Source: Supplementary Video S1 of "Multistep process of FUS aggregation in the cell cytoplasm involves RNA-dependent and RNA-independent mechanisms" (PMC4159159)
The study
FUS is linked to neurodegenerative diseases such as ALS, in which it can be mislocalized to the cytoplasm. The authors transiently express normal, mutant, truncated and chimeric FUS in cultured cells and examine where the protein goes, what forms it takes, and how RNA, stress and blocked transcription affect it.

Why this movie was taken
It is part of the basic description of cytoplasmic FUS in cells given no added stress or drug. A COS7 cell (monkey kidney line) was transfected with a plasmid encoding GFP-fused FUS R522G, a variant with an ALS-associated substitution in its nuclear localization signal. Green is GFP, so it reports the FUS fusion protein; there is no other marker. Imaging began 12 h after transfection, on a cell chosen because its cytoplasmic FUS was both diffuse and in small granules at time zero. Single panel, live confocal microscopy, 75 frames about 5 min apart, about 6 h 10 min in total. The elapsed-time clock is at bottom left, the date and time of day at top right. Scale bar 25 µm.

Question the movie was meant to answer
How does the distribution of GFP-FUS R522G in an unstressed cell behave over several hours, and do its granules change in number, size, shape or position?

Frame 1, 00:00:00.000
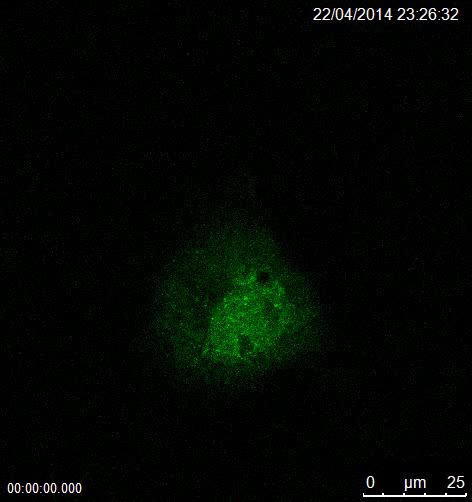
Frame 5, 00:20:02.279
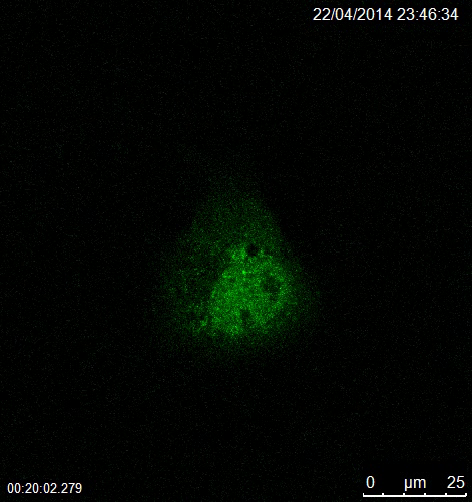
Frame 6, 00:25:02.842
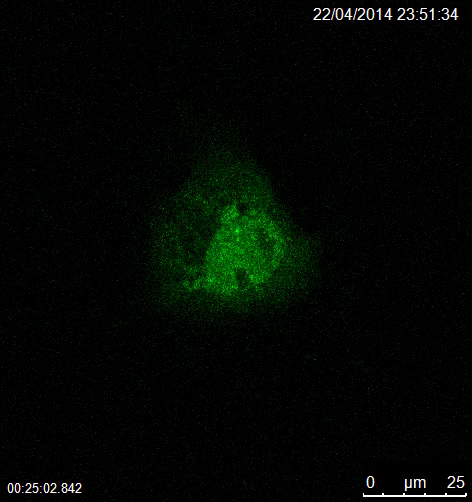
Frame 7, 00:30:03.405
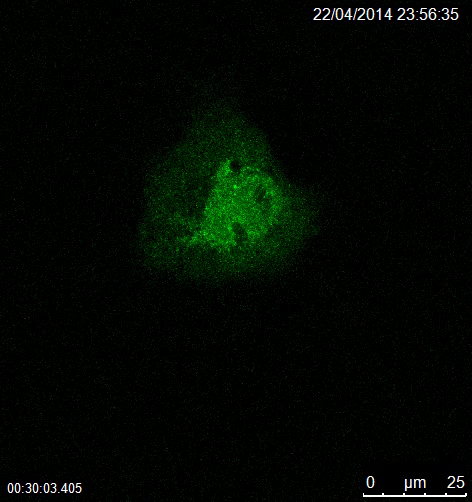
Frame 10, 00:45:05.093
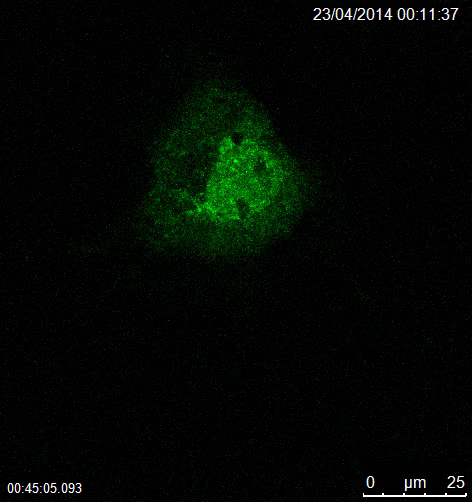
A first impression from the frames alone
The final clusters form at two sites that were already FUS-rich before granules appeared. Seen: the irregular patch at the lower nuclear flank (clear by frames 6-10) becomes the knot. The FUS-rich tip beside the round hole (already brighter in frames 1-7) becomes the collar clumps and then the strand. No comparable large body arises elsewhere, although granules appear through much of the cytoplasm around frames 17-34. Established: condensates nucleate easily on RNA-rich or membrane surfaces, and transport towards the centrosome can concentrate aggregates. Inference: assembly is site-seeded, by local RNA, ER, centrosomal material or earlier micro-assemblies, and does not result from random coalescence across the cell. If general, the initial haze would predict where aggregates form.

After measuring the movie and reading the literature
FUS clusters finish at early-enriched sites, one cell
In one filmed cell, the two lasting clumps of an ALS-linked protein lie where the protein was already concentrated beside the nucleus within the first 40 minutes, but small granules were already present then and five other filmed cells, all stressed, do not show that early concentration decides where the biggest clumps form.

In this COS7 cell, mutant FUS ends as two bright bodies flanking a FUS-poor area beside the nucleus. The first reader proposed that both were seeded where FUS was concentrated before granules existed.

Two limits come first. The timing claim fails: the cell was chosen because it had granules at time zero, and spots exceed a shuffled null in frame 1. And the tests that a seeding cause needs, labels for RNA, ER or centrosome, z-stacks and more unstressed cells, cannot be run on this material.

The positional part holds, for 2 of 2 final bodies in 1 cell. With the nucleus registered, the two strongest cytoplasmic peaks in frames 6-9 are the lower flank and the tip beside the round hole, 3.8 times the cytoplasmic median and about 2.5 times cytoplasm at the same distance from the nucleus. Tracks join them to the knot and strand, and no other large body remains from frame 53. In frames 1-4 the lower patch is not clearly visible and the contrast is weaker; it emerges as the image and probably the plane shift.

How do they grow? Knot signal rises about fourfold to frames 20-24, then is flat or falls while the knot compacts. Outlying granules peak at frames 25-39 and drop nearly sevenfold, as the diffuse cytoplasm brightens. The knot shows no later gain at any of six settings; the strand gains transiently at some. A similar measure does register growth of the largest bodies in S2, where joining is visible. Early filling, compaction and survival therefore fit better than collection from the whole cell. Neighbouring lobes do merge, and one plane in a contracting cell cannot give true mass, so this is inference.

A general rule is not supported. Among five arsenite-treated cells in S2 and S3, early enrichment is significantly linked to late-cluster mass in none. Sector correlations reach p 0.042 in two S3 cells, which cytoplasm thickness could explain; local haze does not beat shifted maps in any of three. In one S2 cell a conspicuous early cluster stays loose while a smaller patch condenses.

The paper already says, citing this movie, that granules merge into one or two aggregates, and that granules gather at the nuclear periphery, where nucleation is likely; its figures show aggregates hugging nuclei. RNA seeding and perinuclear coalescence are published elsewhere. What remains is a traced single case: a modest lead and a new case of a known kind.

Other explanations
1. The early patches are already granule clusters, and the movie shows only their growth: the authors' FG-to-FA model (about 65%, compatible with the best explanation). For: granules at 0:00, spots above null in frame 1, grainy patch by frames 5-7. Limit: granules of 150-200 nm are not resolved here.
2. Long-range collection of granules into two sinks (about 15%). For: outlying granules vanish; stress granules coalesce near the nucleus elsewhere. Against: no net gain at the knot afterwards. Open: one plane.
3. Nuclear blur or thick perinuclear cytoplasm explains the early patches fully (about 15%). For: both abut the nucleus; weak distance-matched contrast in frames 1-4. Against: 2.5x the same-distance median in frames 6-9; separate from the nucleus by frame 20.
4. Centrosomal, aggresome-like collection (about 10%). Fig. 7D shows one such body beside the centrosome, but after 6 h actinomycin D in SH-SY5Y. Against: two bodies either side of a FUS-poor zone; no label here.
5. A general rule that early haze predicts cluster site (about 10%). Against: 0 of 5 other cells significant by late mass; S2 rho about 0.2, p 0.29-0.33; in the S2 upper cell a conspicuous early cluster stays loose while a smaller patch becomes compact; S3 local haze does not beat the shifted-map maximum in 3 of 3 cells (AUC 0.53, 0.63, 0.65; null maxima 0.66, 0.64, 0.66). For: S3 sector rho 0.74, 0.69, 0.88, p 0.083, 0.042, 0.042, which cytoplasm thickness could explain.

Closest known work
Nearest, opened: PMC4159159, same cell; reports granules clustering into one or two aggregates and proposes perinuclear nucleation. Left as new: 2 of 2 final bodies traced to early enriched sites in this cell, and loss of outlying granules without net gain at the knot. PMC3216988 (opened, passages): small stress granules coalesce near the nucleus, microtubule-dependent, in HeLa; same end point, but stress and long-range coalescence. PMC6642089 (opened, passages): intracellular RNA seeds engineered condensates; same seeding idea, no FUS aggregates. PMC8782181, PMC10088059, PMC6322900 (search openings only): proposed pre-stress seeds of granules; ER contacts regulating membraneless organelles; polyQ clusters forming by diffusion before aggresomes. None of the openings returned by ten searches describes tracing mutant-FUS clusters to early sites; most of those papers were not opened.

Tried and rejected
Sector test in the main movie came out negative (p 0.17-0.71) but is discarded as invalid, because its late map kept 95% of mass in one sector and ignored the strand and nuclear rotation. Automatic nuclear masks fail in some frames (e.g. 1-4, 55, 73); their spot counts are unreliable, and mass budgets use only mask areas of 2,700-4,700 px. First mass budget, with a threshold scaled to the median, was replaced by a constant offset, then varied over three offsets and two window sizes. S2/S3 nuclear outlines were placed by eye and the cells deform, so those tests have little power. Needed but impossible here: z-stacks, more unstressed cells, RNA/ER/centrosome labels, photoconversion of outlying granules.

